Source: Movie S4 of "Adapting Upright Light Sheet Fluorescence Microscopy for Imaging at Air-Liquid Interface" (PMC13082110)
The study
The authors build a device that holds a pocket of air inside the medium bath of an upright light sheet microscope, and try it on mouse salivary gland explants, human epidermal equivalent cultures and adult fly brains.

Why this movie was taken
It is part of the epidermal culture demonstration. N/TERT-2G human keratinocytes stably expressing ER-StayGold and mScarlet-I3-K14 (keratin 14) were grown on a PTFE Transwell membrane, with 5 days at the air-liquid interface, then inverted and imaged live from the basal side by lattice light sheet at 37°C, 5% CO2. No treatment is described. Single grayscale panel: maximum intensity projection of ER-StayGold only (brighter = more ER signal), showing two cells from a larger field; displayed with gamma 0.5, so dim signal is lifted. 119 frames; printed clock 00:00 to 45:17, read as min:s (units not printed), so about 23 s per frame. Scale bar 5 µm.

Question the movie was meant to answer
How do the ER network and the outline of these cells behave over time in the living culture?

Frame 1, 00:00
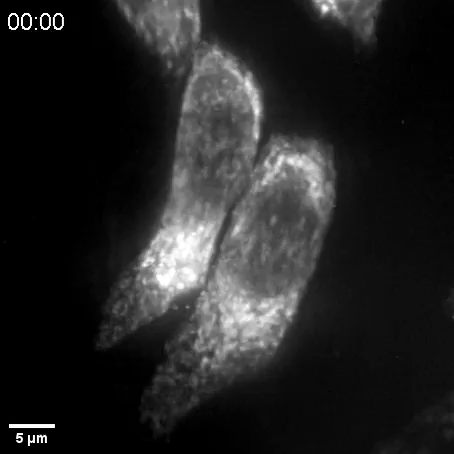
These are two human keratinocytes in a living epidermal culture, seen from the basal side, where such cells normally attach to the substrate, divide and supply the layers above. Their ER makes and folds membrane and secreted proteins, stores calcium and supplies lipid. In other cells, motors and growing microtubules continually pull and remodel its tubules, while sheets crowd around the nucleus. ER-StayGold marks this network, so the cell outline is inferred from where ER ends; the plasma membrane and keratin are not shown. The movie asks how network and outline change over about 45 minutes without treatment.

Both cells start intact, elongated and polarised, roughly 35 µm long, lying side by side with their tapered ends pointing the same way. Each nucleus excludes the reporter, leaving a dim oval crossed by faint ER above or below it in the projection. ER is packed densest beside the nucleus on the tapered side, then thins into an open mesh toward the tip; a second dense band caps the other nuclear end in the right-hand cell. A narrow ER-free cleft separates the pair, probably their cortices and apposed membranes. The dark surroundings are not empty: the companion two-colour movie of this field shows K14-labelled cells with little or no ER reporter crowding the pair and overlapping its tapers in depth. The tapers could be protrusions threading among these neighbours or trailing tails; one frame cannot tell.

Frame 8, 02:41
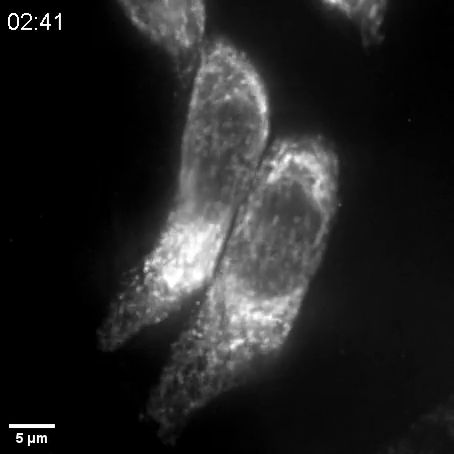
The ER keeps remodelling while both keratinocytes hold their polarised layout. In the tapered regions, the mesh differs in detail from one time point to the next, and its open loops now look more granular. Tubules are probably sliding, branching and fusing along microtubules, but at about 23 s per frame single tubules cannot be followed. The dense ER beside each nucleus stays in place, so this turnover happens within a stable large-scale arrangement.

At the left cell's blunt end, a thin ER rim has gradually become a deeper, mesh-filled cap above the nuclear shadow. ER may be spreading into that end, or the nucleus may be shifting or tilting away from it. The ER-free cleft also narrows, especially along its upper part, so the cells or their peripheral ER are coming closer together; without a membrane marker, the two cannot be separated. Cells and background specks shift together, so the sideways displacement is mostly sample drift, with no clear evidence yet of migration or which end leads.

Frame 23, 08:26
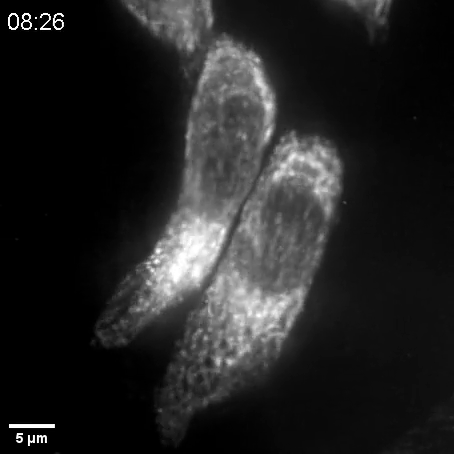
Both keratinocytes are reshaping their ER locally while keeping their polarity, and ER is filling both tapers. In the right-hand cell, the compact ER arch over the blunt end of the nucleus gradually loosens into a broader, looped mesh, and rounded ER-poor gaps become clearer in its tapered region. Motor-driven tubule sliding and sheet-to-tubule conversion could do this; the gaps may hold mitochondria or vesicles, which are unlabelled. The nuclear shadow stays in place, so the arch is probably reorganising rather than being pushed by the nucleus.

The outlines change modestly. After allowing for drift, ER at the left cell's tapered tip reaches about 1 µm further out, and ER in the right cell's taper also extends about 1 µm toward its tip while a side lobe there is lost. The left taper's ER signal grows along with its reach. This suggests that ER is being carried into ends that are extending or already present, not that the pair is migrating.

The cleft is again a continuous ER-free line between the cells, so its earlier narrowing was not lasting closure; the facing cortices or their ER fluctuate.

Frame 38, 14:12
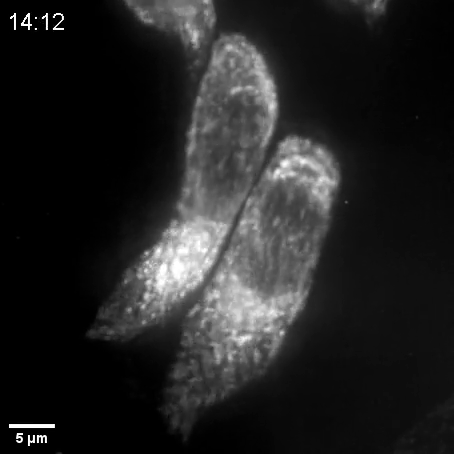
Both keratinocytes keep rearranging ER around a stable polarity, and part of the rearrangement looks reversible. In the right-hand cell, the looped mesh over the blunt nuclear end draws back together from about 12 min into nested crescents, so its earlier loosening was a fluctuation. A thin bright arc also forms at the blunt edge of the left cell's nucleus late in the interval. These are probably ER sheets or bundled tubules lying along the nuclear envelope, though a small nuclear tilt could also bring them edge-on.

In the left cell, bright granular ER continues to spread from the dense perinuclear mass into the formerly sparse tapered region. Its blunt tip becomes pointed and extends about 1 µm, away from the right cell, suggesting that the cell edge protrudes while ER is carried or grows outward.

The right cell's rounded ER gaps become less distinct, and its outer flank, the side away from the cleft, draws in by about 0.5-0.8 µm. Its nuclear shadow creeps about 0.4 µm toward the left cell. The left nucleus does not follow, so this is a small sideways shift of one cell, or a tilt, rather than drift or migration of the pair. The cleft stays open.

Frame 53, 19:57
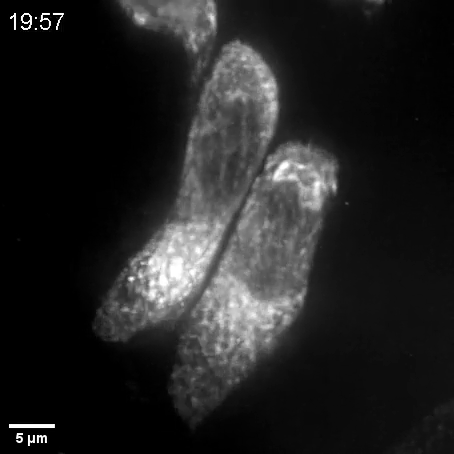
Both keratinocytes pull in their ER-filled ends while staying polarised. After allowing for drift, the right cell's tapered tip recedes by about 1.5 µm and both blunt ends by about 0.5 µm. The left cell's pointed tip rounds up late, mainly after 18 min, undoing its recent sharpening, although the taper behind it keeps broadening and filling with ER. Cortical actomyosin contraction or loss of adhesion could pull the ends in, as could ER withdrawal or a tilt that foreshortens the cells. Because both ends move inward, this is shortening rather than migration along the axis. The right nucleus again creeps roughly 0.3 µm toward the left cell.

The right cell's nested ER crescents gather by about 17 min into an angular band with an arm running down the side of the nucleus, which then persists. Its flank draws in just below, leaving a ragged ER fringe. Stacked sheets or bundled tubules are likely. The left cell's perinuclear arc breaks up, and from about 18 min a straight lengthwise streak, joined by a shorter transverse one, sharpens across its nuclear shadow. It may be ER aligned with microtubules over the nucleus, or a fold of the nuclear envelope, which is continuous with ER. The cleft stays open.

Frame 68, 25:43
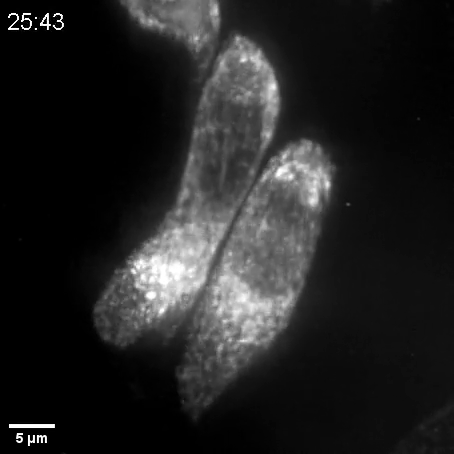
Both keratinocytes partly reverse the recent shortening of their blunt ends, while their tapers diverge. After allowing for drift, ER reaches about 0.3-0.7 µm further into both blunt ends, which become narrower, and the right cell's ragged flank smooths. The left cell's tapered end broadens into a fan and advances by up to about 0.5 µm, with a faint ER-containing lobe beside it facing the right cell; the area filled by ER in this taper grows by about a fifth. The right cell's tapered end instead recedes about another 0.5-1 µm and slims from its outer side, losing a similar share of its ER area. That could fit a trailing tail, but its nucleus moves only about 0.2 µm, sideways rather than along the cell, so local cortical push and pull, or ER movement within it, is more likely than migration.

The right cell's angular ER band loosens from about 22 min into curved strands, then granular clumps, so it was a temporary stacking or bundling. In the left cell, rounded bright ER bodies stand out late near the dense perinuclear mass; they may be tightly packed sheets, small whorls or reporter clusters. The cleft stays open but becomes fainter midway along the pair, as the facing ER crowds or begins to overlap it. The lengthwise streak across the left nucleus sharpens and holds its place, unlike the surrounding ER detail.

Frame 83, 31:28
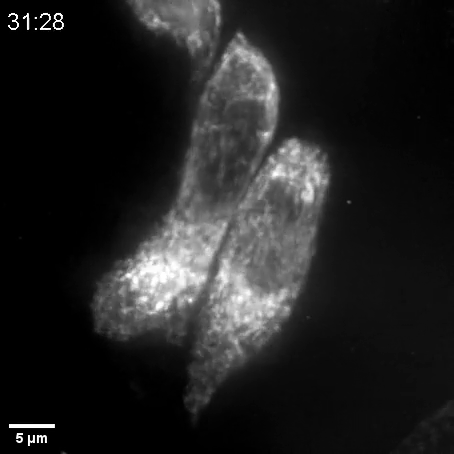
Both keratinocytes keep reshaping their ends while their nuclei barely move, still without net migration. The left cell's blunt end sharpens from a dome into a point, mostly after 29 min, while ER lines its edge and a thin arc reappears along the blunt side of its nucleus. Its main tapered lobe changes reach little, spreading slightly at its outer flank and flattening along its lower edge, as ER fills the smaller lobe facing the right cell. The right cell's taper narrows from both sides, by about 1 µm on the cleft side and somewhat less on the outer side, but keeps its reach, so it is thinning rather than retracting further. Uneven cortical tension or adhesion could explain these opposing changes.

The left cell's rounded ER bodies merge back into the granular mass by about 28-29 min, favouring transient packing over stable whorls. In the right cell, lengthwise strands sharpen in the tapered-side ER, probably along microtubules, while ER clumps spread through the blunt cap. The long streak over the left nucleus outlasts these changes.

The cleft fades steadily midway along the pair, becoming nearly indistinct there by about 30 min, and fine lines appear across it. Overlap in projection is likelier than fusion, since the cleft stays open elsewhere.

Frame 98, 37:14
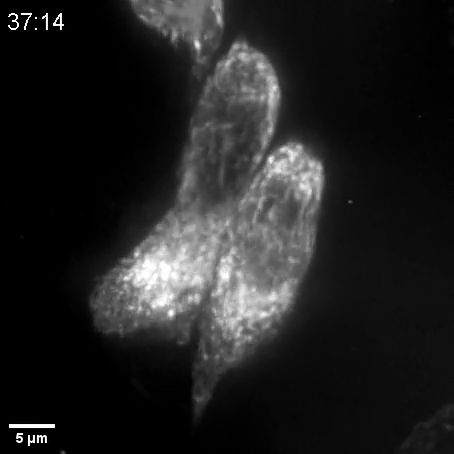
Both keratinocytes draw in and round off their blunt ends while their nuclei move little, so there is still no net migration. The left cell's pointed blunt end becomes a dome, about 0.8 µm shorter; this sharpening was as reversible as earlier ones. The thin ER arc at the blunt side of its nucleus flattens into a straight transverse band but remains. Below it, the lengthwise streak and its crossbar are now at their clearest. Their persistence in one place, while neighbouring ER turns over, fits a nuclear-envelope fold better than a passing ER strand; in other cells, such invaginations are very stable in interphase (PMC9243388). That identity remains a guess without a lamin marker.

The right cell's blunt cap slims by a similar amount to the left cell's shortening. Its taper keeps thinning, now mainly from its outer side, until ER fills only a narrow spike, without losing reach, as expected if the cortex squeezes sideways around a tip that remains anchored.

The cleft stays faint midway along the pair, visible only as a thin broken line in some frames, and from about 34 min it also fades closer to the tapers. This spreading loss supports flanks sliding over each other in projection, or pressing together, rather than fusion.

ER strands over the right nucleus regroup around small dark windows, and beaded ER bodies return at the left perinuclear mass by 36 min. The neighbour's lower edge frays into short ER fingers, perhaps along small protrusions.

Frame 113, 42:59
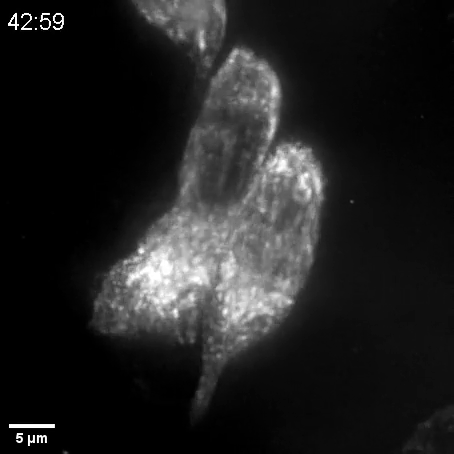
Both keratinocytes keep their polarity and nearly the same nuclear positions while reshaping their edges, again without net migration. The left cell's blunt end draws in by roughly another 0.5-0.8 µm, mostly by about 40 min, and the ER band along the blunt side of its nucleus breaks into granular mesh. The lengthwise streak over the nucleus dims slightly but persists.

The right cell's taper slims again into a thin, more even-width process. Its outer flank moves in by up to about 1.5 µm near the taper's base, while the cleft side moves by about 0.5 µm at most, and reach falls by no more than about 0.5 µm. That still fits an anchored tip being squeezed sideways, or a thinning tail.

The left cell's smaller lobe fills with streaky ER that runs toward its edge and crowds the cleft, probably carried along microtubules. By the end, a clear gap remains mainly near the tapers, and even the previously clear upper stretch is blurring. Greater overlap in projection or tighter apposition is likelier than fusion.

In the right cell's blunt cap, ER curls into a bright loop around a small ER-poor core from about 39 min and remains there. It may wrap an unlabelled organelle or be a curled sheet. ER windows over the nucleus become less distinct.

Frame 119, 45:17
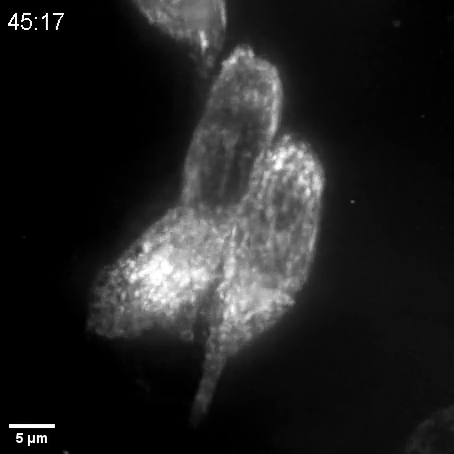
Both keratinocytes push out small ER-filled projections without regaining their earlier size. After allowing for drift, only the cleft-side shoulder of the right cell's blunt cap advances, by about 0.5-1 µm, and becomes more pointed; the rest of the cap holds. The left cell gains a small ER-lined knob at its blunt end and up to about 0.5 µm at its main tapered tip. The left cell's smaller lobe instead loses its streaky ER, and the right cell's thin process keeps its reach, consistent with an anchored tip.

As that lobe clears, the lower cleft widens, and a bright ER strand sharpens along the right cell's facing edge. This reopening further disfavours fusion, although the upper stretch still looks overlapped or tightly apposed.

The ER loop in the right cap breaks into clumps by about 44:30, so it was transient too, and lengthwise strands with dark windows return over that nucleus. The long streak over the left nucleus is still there.

Over 45 minutes, most ER detail fluctuates around a stable polarity, while the right nucleus has crept about 1.6 µm toward the left cell and the left nucleus has moved less than about 0.6 µm. Local cytoskeletal forces probably drive both ER and edges, but were not imaged.

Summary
Two polarised keratinocytes kept the same broad ER layout for 45 min: dense ER beside the nucleus, open mesh in the ends. Most finer ER structures formed and dispersed within minutes, probably moved by motors and microtubules, which were not imaged. The right cell's ER arch loosened by 08:26, regrouped from about 12 min, loosened again from 22 min and later formed a loop (39-44 min). One exception was a lengthwise streak over the left nucleus, which sharpened at about 18 min and lasted to the end. Blunt ends fluctuated by about 1-1.5 µm and finished somewhat drawn in.

Other changes accumulated gradually. The left cell's sparse taper filled from the start and became a broad, ER-filled fan; its ER-covered area roughly doubled by about 25 min, then changed little. The right cell's taper first gained ER until about 12 min, then shrank to about half that area by 29 min and a quarter by 45 min, ending as a narrow process. The right cell's outer flank moved about 3 µm toward the left cell over the movie, its nucleus about 1.6 µm, mostly by 25:43; the left nucleus hardly moved. The middle cleft faded from about 22 min, was nearly indistinct by 30 min and did not clearly recover. Neither cell divided or visibly detached.

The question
Partly answered. The movie clearly shows that ER texture changes continually within a stable large-scale arrangement (00:00, 08:26, 25:43). The apparent outlines combine reversible fluctuations at the blunt ends with lasting remodelling: left taper broadened, right taper thinned, right cell narrowed and shifted sideways (compare 00:00, 25:43, 37:14, 45:17). Individual tubules cannot be followed at 23 s per frame in a projection. Outline is inferred from ER alone, so edge movement, ER withdrawal, cell tilt and overlap are not fully separable. The companion two-colour movie shows K14-labelled neighbours crowding and overlapping the pair, so unseen cells may also shape these edges. Two cells in one culture, with no treatment or comparison, cannot show what is typical or what drives it.

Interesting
1. The neighbours' tapers remodel oppositely, one broadening as the other thins (08:26 versus 45:17). They grow together at first and diverge only after about 12 min, which weakens simple competition; mechanical coupling, unlabelled neighbours or coincidence remain possible. Confidence: high for the shapes, low for coupling. Test: image membrane and F-actin in many pairs, then locally ablate or relax one cell.

2. The right cell shifts toward its neighbour and narrows as the cleft fades (08:26, 25:43, 37:14). It may slide over or under it, an early step of crowding or of the delamination by which basal keratinocytes can leave the basal layer (PMC5849617), or simply tilt. Confidence: high for the shift, low for its meaning. Test: view unprojected z-stacks with two-colour membranes, and follow for hours with K10 or involucrin reporters.

3. ER arches, loops and bright bodies dissolve within minutes, yet the streak over the left nucleus lasts about 27 min. The former could be temporary sheet stacking around organelles, or reporter clustering; the latter may be a nuclear-envelope fold, since such invaginations are stable in other cells (PMC9243388). Confidence: high for the difference in lifetime, low for structure. Test: faster volumetric imaging with lamin, mitochondrial and microtubule labels, a second ER marker, low-dose nocodazole, and correlative electron microscopy.

